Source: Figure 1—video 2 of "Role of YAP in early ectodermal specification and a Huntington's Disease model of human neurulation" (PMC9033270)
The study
The authors grow human embryonic stem cells (RUES2 line) on 500 µm circular micropatterns, where they self-organize into "neuruloids", a model of human neurulation. They examine the Hippo pathway effector YAP during this process, in wild-type cells and in cells with a Huntington's Disease mutation.

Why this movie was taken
It is a detail view of a wild-type colony with no Hippo inhibitor added. After 3 days of neural induction (SB431542 + LDN193189), LDN was removed and BMP4 was added (with SB431542). Green is YAP tagged with GFP at both endogenous alleles; red is H2B-mCherry, marking nuclei; overlap looks yellow. Single panel showing part of one colony near its edge; the black area is presumably outside the colony. The time course covers 18 h to 24 h after BMP4 addition; no clock or scale bar is visible in the frames supplied, and the frame interval is not stated. The file repeats frames (about 23 distinct out of 125).

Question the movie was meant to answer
How do the level of YAP and its location, within cells and across the colony, behave over this period after BMP4 addition?

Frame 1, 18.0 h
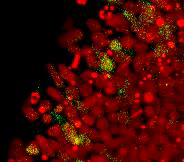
The colony is a sheet of neurally induced human stem cells deciding between neural and non-neural ectoderm. In finished neuruloids, neural crest surrounds a compact neural centre (PMC10505792), so BMP4 probably acts most strongly at the rim. YAP may help read out position. When Hippo kinases LATS1/2 are active, as in crowded epithelium, they phosphorylate YAP, which is then held in the cytoplasm or degraded. Unphosphorylated YAP enters the nucleus and works with TEAD factors to drive transcription. Because GFP sits on both endogenous YAP alleles, brightness should track the cell's own protein, and overlap with H2B-mCherry suggests nuclear YAP. The movie asks where YAP rises and whether it enters nuclei.

This image, labelled 18.0 h, matches about 14 h after BMP4 on the clock of the whole-quadrant movie of the same colony, and its distinct images are 30 min apart, so the labels compress real time. YAP is patchy. Most nuclei carry little detectable YAP-GFP, partly because the display hides the dimmest signal, but scattered cells, mostly in the outer part of the colony, are clearly positive. In several of these the signal covers the nucleus, whereas one patch near the edge lies between nuclei, consistent with cytoplasmic YAP. The densely packed interior is nearly negative, so the response is so far neither colony-wide nor a continuous rim. Small, intensely H2B-bright bodies, some clustered, are probably condensed chromatin of dying cells; a bar-shaped one near the edge could be a metaphase plate.

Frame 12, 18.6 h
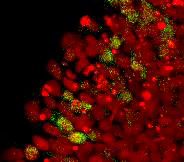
The outer cells are keeping, and probably slightly widening, their patchy YAP response. Near the edge, one elongated YAP-positive area has resolved into two strongly positive neighbouring nuclei that stay bright through the interval, so nuclear YAP here lasts at least tens of minutes. The YAP beside them, in a gap between nuclei, also persists and now abuts one of these nuclei. It may be that cell's own cytoplasm, which would mean YAP occupies both compartments rather than being wholly nuclear.

A few more cells farther in now show YAP over their nuclei. Rising protein or nuclear import could explain this, but so could cells moving into the optical plane, since other positive cells dim or shift between frames. The packed interior remains nearly negative, consistent with crowding-dependent Hippo restraint, though this movie does not test that.

The bar-shaped chromatin is gone, with two rounded nuclei near its former site. That fits a completed division, but the separation itself was not captured.

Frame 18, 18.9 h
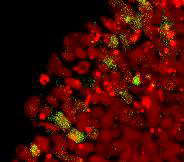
The YAP response stays mosaic, with some cells holding nuclear YAP while others lose detectable signal within a single imaging step. The two neighbouring positive cells near the edge still show YAP over their nuclei and in adjacent H2B-poor areas, supporting the earlier idea that YAP occupies both compartments. The short row of positive cells just inward of them has largely faded. Export and degradation could contribute, but the nuclei there have also rearranged, so movement out of the optical plane is at least as likely.

Farther in, a compact, intensely YAP-positive body with little H2B overlap appears close to where an elongated positive cell lay. That cell may have rounded up, concentrating its cytoplasmic YAP, for division or in dying, but its identity is not certain. Faint YAP also lies in gaps between outer nuclei, probably in cytoplasm.

The packed interior remains nearly negative, so there is still no inward spread of YAP activation.

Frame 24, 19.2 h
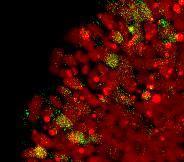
YAP remains in a subset of outer cells, and nuclear YAP now looks more sustained in some of them. The two neighbouring positive cells keep YAP over their nuclei, with some still in an adjacent H2B-poor area. The positive cell nearest the edge on that side also persists and shows broader overlap with H2B. Farther along the rim, ragged YAP signal has given way to a rounded, evenly filled patch over a nucleus, while a neighbouring group of edge cells shows wider signal. Import or accumulation could produce this, but so could nuclei moving more fully into the optical plane.

The compact YAP-rich body is no longer at its earlier site. A smaller H2B-bright body with some YAP lies deeper and could be its remnant, which would favour death over division, but the link is uncertain. Faint YAP between some outer nuclei has also faded.

The packed interior shows only sparse signal, so the outer bias persists without clear inward spread.

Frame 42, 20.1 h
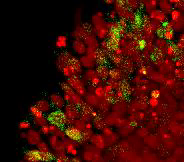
The outer cells are redistributing YAP as well as keeping it, and neighbours are diverging. Of the two long-lived positive cells, the one nearer the edge now holds YAP in a ragged ring around a dimmer, mixed centre with little H2B, having lost its earlier even overlap over several steps. That suggests a cytoplasmic shift, as LATS phosphorylation could cause, though a nucleus sliding partly out of the plane would look similar. Its partner still has YAP over its nucleus, as do elongated cells at the rim.

Farther along the outer zone, more YAP has appeared by 20.1 h, some over nuclei and some in H2B-poor areas, so this is not purely nuclear entry. The round positive nucleus I took as a sign of more sustained YAP vanished within one step, so that reading was too strong there.

A lobed, H2B-bright body now sits just off the colony margin, probably a dying cell being shed. The packed interior remains nearly negative.

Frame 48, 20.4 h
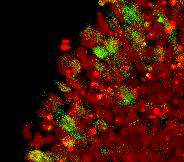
The colony's YAP signal rises in one step, by about 40% here, while H2B stays steady. In the whole-quadrant movie the packed interior and the rest of the rim brighten in the same step, so part of this gain is shared imaging or a colony-wide change rather than local Hippo regulation. Within it, outer cells still shift YAP individually. The long-lived cell that held a YAP ring now shows a more evenly filled, elongated patch with H2B overlap, plus tails in H2B-poor areas on either side. This weakens my reading of a lasting cytoplasmic shift: nuclear re-entry is possible, since other human embryonic stem cells show YAP localization fluctuations and epithelial cells can expel and re-import it within 0.5–2 h (PMC7486942), but so is the nucleus sliding back into the optical plane. Its partner appears to have lost much of its YAP overlap, though the crowding leaves its identity uncertain.

Farther along the outer zone, one compact YAP-rich, H2B-poor area abuts a YAP-positive nucleus, and another lies deeper beside mixed signal, so cytoplasmic YAP probably contributes alongside nuclear YAP. A slender edge cell has also become clearly positive.

The H2B-bright body off the margin now looks like two stacked lumps, but it was already lobed one step earlier, so a dying cell remains likelier than anaphase. The packed interior remains mostly negative.

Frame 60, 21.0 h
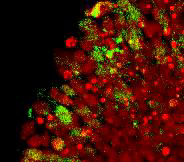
The outer cells' YAP first dims and then rebounds slightly above its 20.4 h level. The same fall and rise spans the whole quadrant with steady H2B, so much of it is probably shared imaging or a colony-wide change. On top of this, the long-lived positive cell brightens more than most. Its YAP first stretched from a dimmer, H2B-overlapping patch into a thin process reaching the colony margin; by 21.0 h the process is faint and YAP fills a bright, compact, nucleus-sized oval. The process is probably cytoplasm of an elongated cell, which supports YAP occupying both compartments. Because H2B in the oval is no stronger than around it, nuclear accumulation is only one possibility; the cell shortening or its nucleus centring in the optical plane are others. A rounded neighbour keeps YAP over its H2B.

Farther along the outer zone, two broad YAP-positive areas have become a ragged patch plus small, intense pieces. Cell fragmentation is possible, as is cytoplasm squeezed between rearranging nuclei. Still farther along, an outermost cell at the margin carries intense YAP over bright H2B.

The H2B-bright body off the margin is now one lumpy mass, in keeping with a dying cell. The packed interior remains mostly negative.

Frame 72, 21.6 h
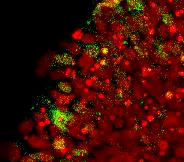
The outer cells' YAP signal falls by about a third over this interval, and it dims across the whole quadrant as well, so much of the loss is shared imaging or a colony-wide change rather than cell-by-cell loss. The long-lived positive cell is an exception: it stays bright, but its YAP, a filled oval until about 21.3 h, spreads by 21.6 h into a ragged, branched area around a small H2B-bright spot. YAP could be leaving the nucleus, but a condensing nucleus, an engulfed chromatin fragment or a shifted optical plane would look similar.

Farther along the outer zone, the large ragged patch dims, leaving weaker YAP beside small round bodies that carry both YAP and H2B. This favours cell fragmentation over squeezed cytoplasm, without proving death.

A cell near the margin gains YAP over its nucleus despite the general dimming, and the rounded neighbour keeps its nuclear YAP. Yet faint, broad nuclei appearing at the outermost edge have little detectable YAP, so an edge position alone does not guarantee a response. The interior remains mostly negative.

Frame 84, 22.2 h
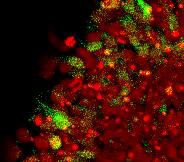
The outer cells recover the YAP signal they had lost, back to about its 21.0 h level, and the recovery spans the whole quadrant. What is new is modest: the zone a few cells inward from the rim now carries about a third more YAP than at 21.0 h, while the outermost cells do not. Dim YAP appears over many nuclei along one side by 21.9 h and is still present at 22.2 h. Rising YAP as Hippo restraint eases would fit the inward gain, but shared brightness changes and a shift in the optical plane could contribute. Near the margin, a ragged patch becomes an evenly filled oval with some H2B overlap, suggesting a YAP-positive nucleus, while another small positive oval largely disperses.

The long-lived cell loses its branched outline and becomes a filled oval with a tapering process toward the margin, much as before. The H2B spot is no longer at its centre, so the condensing nucleus I suggested at 21.6 h now looks unlikely. Its rounded neighbour holds bright YAP over H2B throughout. The deeper, packed interior stays mostly negative.

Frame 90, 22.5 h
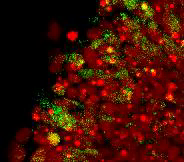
The outer cells keep most of their recovered YAP while it shifts within and between them. Dim YAP still lies over many nuclei along the side where it reached inward, so this inward reach has now lasted three images, about an hour on the colony's own clock. Just inside the rim, a row of moderately YAP-positive, H2B-poor areas appears, probably cytoplasm or cells partly in the optical plane, so the gain is not simply nuclear entry.

The long-lived cell's even oval breaks into a YAP-rich, H2B-poor part toward the margin and an inner part with more H2B overlap. Its process is now a short, faint patch. YAP in both compartments fits, though an overlapping neighbour's nucleus could contribute. The rounded neighbour keeps bright YAP over H2B, making it the steadiest nuclear example. The oval near the margin shrinks.

Two parallel H2B bars in the outer zone at 22.2 h, possibly an anaphase, are gone, without clearly traceable daughters. The deeper interior remains mostly negative.

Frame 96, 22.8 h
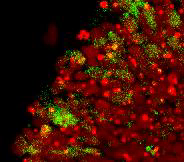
The outer cells keep the wider YAP response, and along the side where it reached inward, several diffuse areas now resolve into distinct ovals of mixed YAP and H2B, probably YAP-positive nuclei. Nuclear accumulation would fit, as would nuclei settling into the optical plane. The H2B-poor row just inside the rim persists but becomes more speckled with H2B, so some of it was probably cells partly out of plane rather than purely cytoplasmic YAP.

The long-lived cell's two parts merge again into one broad YAP-rich area, so the split at 22.5 h was not lasting. Its rounded neighbour apparently shifts toward the margin and now looks smaller, with less YAP relative to H2B; even my steadiest nuclear example is changing.

In the mostly negative interior, a small, intense YAP body appears beside bright H2B pieces. A fragmenting cell is likelier than a new patterned response, but one frame cannot settle it.

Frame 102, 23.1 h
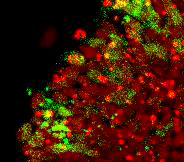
The strongest YAP response in the outer zone changes abruptly: the long-lived cell's single broad area is replaced within one 30 min step by several intense, sharply bounded pieces spread along the rim. Most have little H2B, while a few overlap it. Apoptotic fragmentation could do this, and small H2B-poor YAP bodies just off the margin would fit shed debris. But the pieces together cover more area than before, so neighbouring cells gaining YAP or entering the optical plane probably contribute. I can no longer follow the long-lived cell with confidence. A compact body with strong YAP and H2B lies nearby, but whether it is the rounded neighbour is unclear.

The burst is only partly local: YAP brightens in the same step along the rest of the rim and, in the whole-quadrant movie, in the interior, with steady H2B. Along the side where the response reached inward, the dim YAP-positive nuclei persist and the outermost cells become brighter. The H2B-poor row inside the rim weakens.

In the interior, the intense YAP body has shrunk to a faint speck, favouring a transient fragment over a new response. Only faint patches appear elsewhere there.

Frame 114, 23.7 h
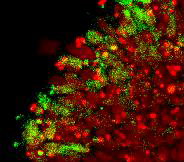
The outer cells now carry YAP along a more continuous stretch of the colony rim. Several broad ovals mixing YAP and H2B, probably YAP-positive nuclei, occupy stretches that were weak at 23.1 h. The net gain since 23.1 h lies in the outermost one or two cells, where mean YAP is over half as high again; a few cells farther in, YAP is about as bright as it was then. In between, at 23.4 h, signal dipped in most of the field and across the whole quadrant, interior included, so the dip and recovery are mostly shared imaging or colony-wide. Easing Hippo restraint could raise YAP in the outermost cells, whose signal did not dip.

The intense pieces largely disperse by 23.4 h, so that burst was not itself a lasting gain. An elongated area persists and brightens, arguing against the whole cluster being a fragmenting cell; small YAP bodies off the margin still fit debris. By 23.7 h, the outermost neighbours hold strong YAP partly over H2B.

Large, faint nuclei at the margin remain YAP-poor, so the rim is still mosaic, and the packed interior stays mostly negative.

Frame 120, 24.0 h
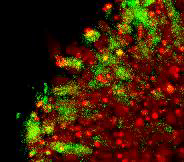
The outer cells reach their highest YAP of the sequence, with YAP along most of the rim and for several cells inward. This last step adds most just inside the rim and a few cells deeper, while the outermost band rises only slightly; the whole quadrant brightens too, so part of the step may be shared imaging. The outermost positive group and the elongated cell persist. Farther in, a diffuse YAP-positive area becomes a brighter, more compact oval with limited H2B overlap, so its gain cannot be assigned to the nucleus alone.

One inner positive cell now shows a short H2B bar flanked by YAP, possibly a metaphase plate with YAP in the surrounding cytoplasm after nuclear envelope breakdown. At the margin, YAP surrounds an eccentric H2B-bright mass in a rounded body; mitotic rounding or death could explain it. Nearby, a bright H2B mass has become several pieces, favouring death.

The packed interior remains mostly negative. Over the sequence, about 10 h on the colony's own clock, YAP rises mainly in outer cells, in both compartments and unevenly; crowding-dependent Hippo restraint is a plausible cause, but untested in this movie.

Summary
The colony is neurally induced ectoderm responding to BMP4. In other epithelia, crowding activates LATS kinases, which keep YAP out of nuclei or promote its degradation, whereas spread cells at free edges let YAP enter nuclei and work with TEAD. BMP4 probably also acts most strongly at the rim. Either cue could favour YAP in outer cells.

The labels run from 18 to 24 h, but the images match the clocked whole-quadrant movie of this colony one for one, 30 min apart, from about 14 to 24 h after BMP4. Times below are labels.

At 18.0 h only scattered, mostly outer cells carried clear YAP. The rise that followed was uneven: peaks at 20.4, 21.0, 21.9–22.2 and 23.1 h alternated with dips. Most of these swings were shared by the whole quadrant while H2B stayed steady, so they are largely imaging or colony-wide. Beneath them the response stayed mosaic, with cells shifting YAP relative to H2B between images. By 22.2 h YAP reached modestly farther inward along one side. Bright pieces near the rim at 23.1 h soon dispersed. By 24.0 h YAP was at its highest along most of the rim and several cells inward, while the packed interior stayed mostly negative. Fragmented chromatin throughout suggests ongoing cell death.

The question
The movie answers partly. The level and colony pattern are fairly clear: mean YAP signal in this field rises about fourfold, or nearly threefold on the quadrant movie's display, which hides less dim signal. It rises mainly in outer cells. Single-step changes are unreliable, but the trend outlasts them.

Location within cells is less clear. YAP stays somewhat stronger over H2B than between nuclei, but this bias weakens slightly rather than strengthening: about 80% of clearly positive outer area lay over H2B at 18.0 h and 56% at 24.0 h, against about half expected by chance. YAP therefore rises in both compartments, with no wholesale nuclear entry. In the companion colony given the LATS inhibitor TRULI, the brightest YAP still lies mostly over H2B at 24 h and YAP is high farther inward, which fits LATS holding YAP back in untreated cells. The quadrant movie shows rim YAP low in the first hour and several times higher by 24 h, so the rise follows BMP4; without an unstimulated colony, cause is not shown.

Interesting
1. Neighbouring outer cells differ strongly in YAP: some outermost cells carry intense YAP over H2B at 21.0 h, while faint, broad nuclei at the very margin at 21.6 h are YAP-poor. Edge position alone may not set YAP; fate, cell cycle or local tension could contribute. I am moderately sure of the mosaicism. Three-dimensional tracking followed by staining for TFAP2A, SOX10 and PAX6 would test links to fate.

2. Total YAP probably rises, rather than existing YAP simply moving into nuclei, because signal grows between nuclei at least as fast as over them. I have moderate confidence, because out-of-plane nuclei could mimic this and compression blurs the two channels together. Some cells' back-and-forth could be real: human embryonic stem cells elsewhere show YAP localization fluctuations, and epithelial cells show exit and re-entry within 0.5–2 h (PMC7486942), which 30 min sampling barely resolves. Faster membrane-labelled z-stacks, phospho-YAP staining and a TEAD reporter would separate abundance, location and activity.

3. Some small, intense YAP bodies lie off the margin or beside H2B fragments, and one in the interior at 22.8 h had nearly vanished by 23.1 h. Dying cells may concentrate YAP, or YAP-high cells may die more often; autofluorescence is also possible. Confidence is low. A live caspase reporter, untagged controls and caspase inhibition would help.

